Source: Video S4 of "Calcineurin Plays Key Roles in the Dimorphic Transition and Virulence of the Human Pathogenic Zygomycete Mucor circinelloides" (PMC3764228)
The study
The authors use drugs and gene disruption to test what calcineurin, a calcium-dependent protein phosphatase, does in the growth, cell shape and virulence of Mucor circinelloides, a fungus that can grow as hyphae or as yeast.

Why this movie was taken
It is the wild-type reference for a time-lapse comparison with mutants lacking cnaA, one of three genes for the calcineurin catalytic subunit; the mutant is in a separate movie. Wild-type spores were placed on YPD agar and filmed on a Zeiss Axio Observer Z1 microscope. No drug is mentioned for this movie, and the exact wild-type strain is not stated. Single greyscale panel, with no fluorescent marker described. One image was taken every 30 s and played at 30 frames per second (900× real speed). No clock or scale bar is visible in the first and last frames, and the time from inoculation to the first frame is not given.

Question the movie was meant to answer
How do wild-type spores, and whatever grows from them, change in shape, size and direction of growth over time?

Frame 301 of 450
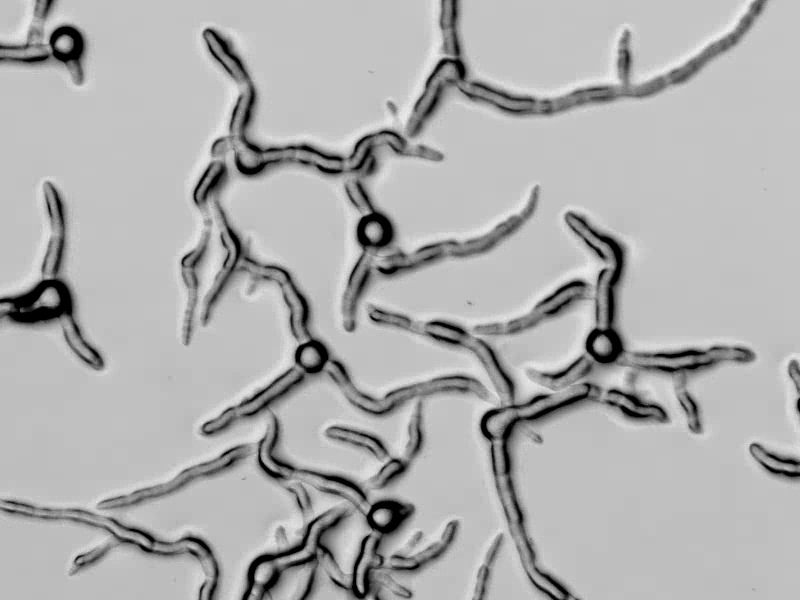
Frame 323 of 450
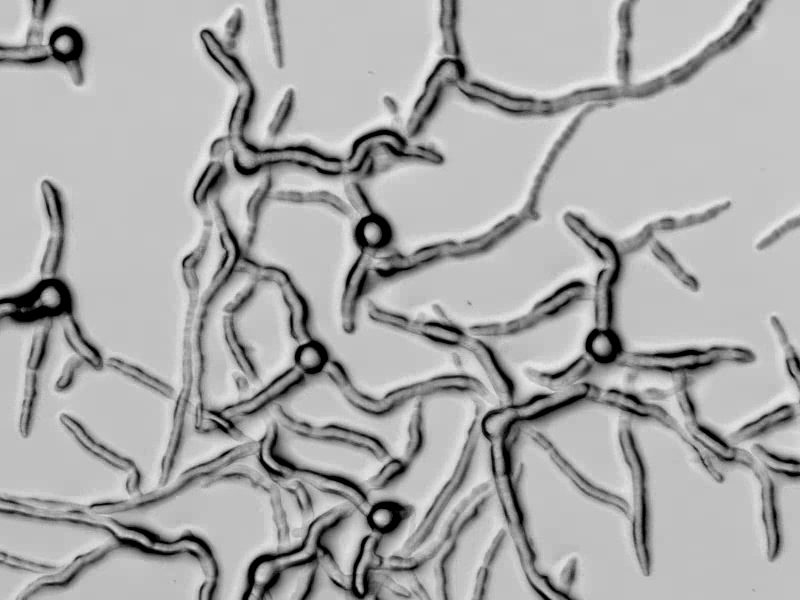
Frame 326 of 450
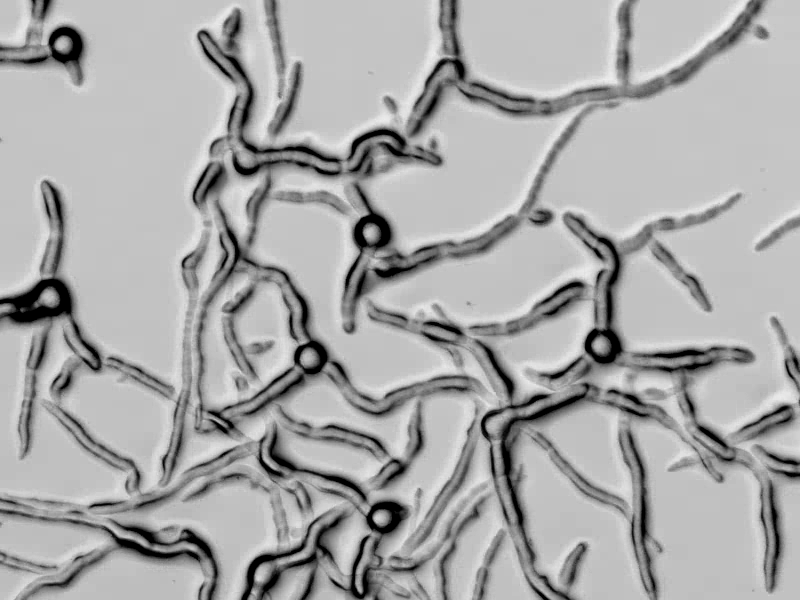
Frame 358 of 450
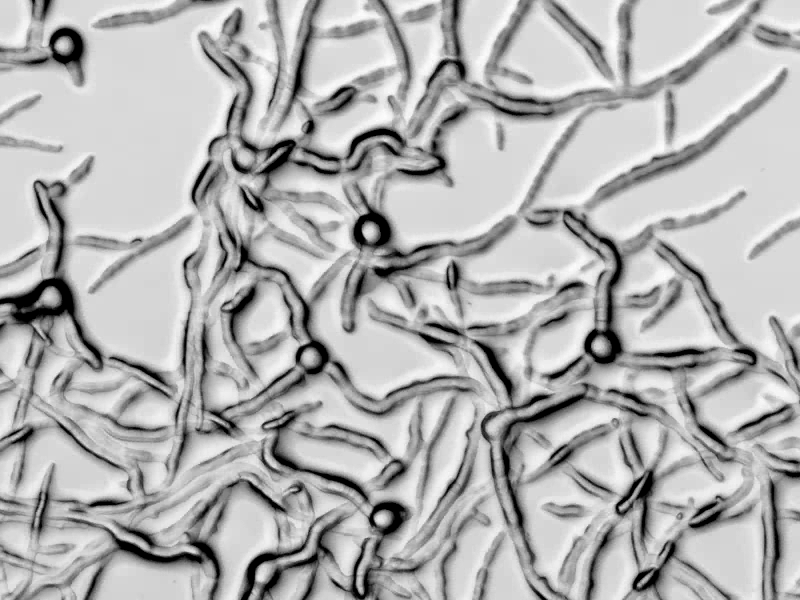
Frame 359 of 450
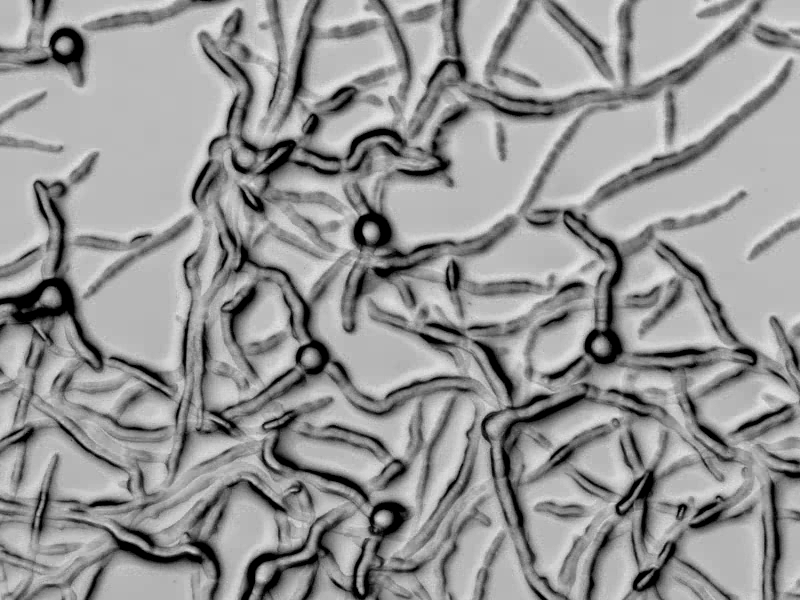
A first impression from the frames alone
Branches from two different networks seem to grow toward each other and form a standing bridge. Seen: by frame 308 a pale stub leaves the flank of the central germling's short upper tube and points left, while another branch rises from the hyphal junction on the other side of the gap. By frame 321 a continuous-looking pale arch spans the gap. It stays in place through frames 323, 326, 334 and 358, with no obvious overshoot of either tip. Established: tip homing and fusion are well known in ascomycete germlings and colonies, and vegetative fusion is generally considered uncommon in Mucorales. Inference: two facing branches that meet and stop could be homing or an anastomosis, or a crossing at another depth. The notes record only that fusion was not shown and do not follow this bridge.

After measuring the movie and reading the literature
Apparent hyphal bridge is a side-on contact
An apparent bridge between two Mucor networks is one branch abutting the side of another whose tip had already grown past, so the two tips did not meet and no homing or fusion is shown.

The first reader saw two branches of a wild-type Mucor colony that seemed to grow toward each other and form a bridge with no overshoot. A lasting contact is there, 1 event, but two tips did not meet. Whether the hyphae fused cannot be tested here: there is no depth or cytoplasm marker.

Branch A came first. Its tip was at the later contact place at frame 310, when the tip of branch B was still 70 px away, and by frame 313 it had grown on. That alone contradicts the description. A then faded at the edge of a thick older hypha, and a tip in line with it appeared on the far side at frames 317-318 and kept growing. The hidden 38 px took about 5.5 frames, near A's visible speed. That this is one hypha passing beneath is inferred; a new branch of the thick hypha is not excluded, since another stub arises on that side nearby.

Branch B left the central germling at about frame 305-307, first up and left, then left, and reached A's side at frames 319-321. The arch is this T-shaped contact and persists to frame 358. B's heading swung about 30 degrees onto the contact point between frames 308 and 311. This favours homing, but it is one bend with no null, and A made no matching turn.

At B's tip the outcome is open. No exit beyond A is seen through frame 329, which speaks for a stop. B pales at A, faint lines later cross A, and a branch leaves B's lower side near A at frames 342-346, which speaks for a dip under A.

Other contacts do not settle it. By eye, a tip appears opposite in 3 of 8 contacts in this movie and not in 5 of 8, B included. In the other wild-type movie it does in 2 of 3. Two automatic tests (9/16 against 21/60; 2/17 against 0.3 expected, P=0.04) both missed branch A, so neither is support. A tip can also stop in free agar, so arrest at contact need not be a response.

The paper does not discuss hyphal contact in the passages found, and Figure 10 shows none. Tip-to-side fusion is known in fungi generally; I found no open paper on it in this species. Fusion or homing at B: about 8%.

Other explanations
1. B arrested by contact or crowding, no fusion (about 52%). For: no exit through frame 329; 5 of 8 contacts including B show none. Against: at least one tip stopped without contact, so contact need not be the cause. Cause untested.

2. B dips under A and stays hidden or branches (about 35%). For: B tapers and pales at A as A did; faint lines across A from about frame 330; a branch emerges from B's lower side near A at frames 342-346. Against: no in-line exit.

3. B homes to A and attaches or fuses (about 8%). For: heading swings about 30 degrees onto the contact point; lasting contact; no exit. Against: A shows no matching turn and its tip had gone. No wall opening or flow can be resolved, which is not evidence either way.

4. Alternative for A only: the tip beyond the thick hypha is a new branch of that hypha, not A. Not excluded; a second stub appears on the same side near (305-310,140) at about frame 326-328. Against: alignment, timing and speed match A. If true, A still passed the contact place first.

5. Artefact of drift, splice or compression (under 5%): growth is smooth frame to frame and sampled drift is 1 px or less.

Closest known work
Nearest opened: PMC2728830, review of hypha orientation: hyphae in a mycelium avoid each other and can also fuse tip-to-tip or tip-to-side. Same: tip-to-side geometry. Differs: general; no Mucor contact in the passages read. Left as new: nothing established; only an unresolved contact in Mucor.
PMC6989107 (opened): Mucor calcineurin follow-up; no match for fusion, anastomosis or heterokaryon terms.
Not opened, abstracts only: PMC3068686, Neurospora fusion mutants; PMC4724407, anastomosis in Rhizophagus irregularis; PMC4241652, Parasitella fusing with mucoralean hosts. All differ in organism or in having genetic or structural proof.
Seven searches found no open paper showing or excluding vegetative fusion in Mucor circinelloides; that it is uncommon in Mucorales is background knowledge, not tested here.

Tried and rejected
Sector test for tips beyond contacts: 9/16 ahead versus 21/60 lateral; missed branch A. New-tip test: 2 of 17 contacts versus 0.3 expected, P=0.04; also missed branch A, B negative, one of the two hits has two candidate tips, so not used as support. Brightness threshold on B's kymograph is triggered by A after frame 309; tip tracks used instead. The vertical hypha left of A from frame 330 was rejected as B's exit. Contrast-stretched averages did not resolve whether B lies under A.

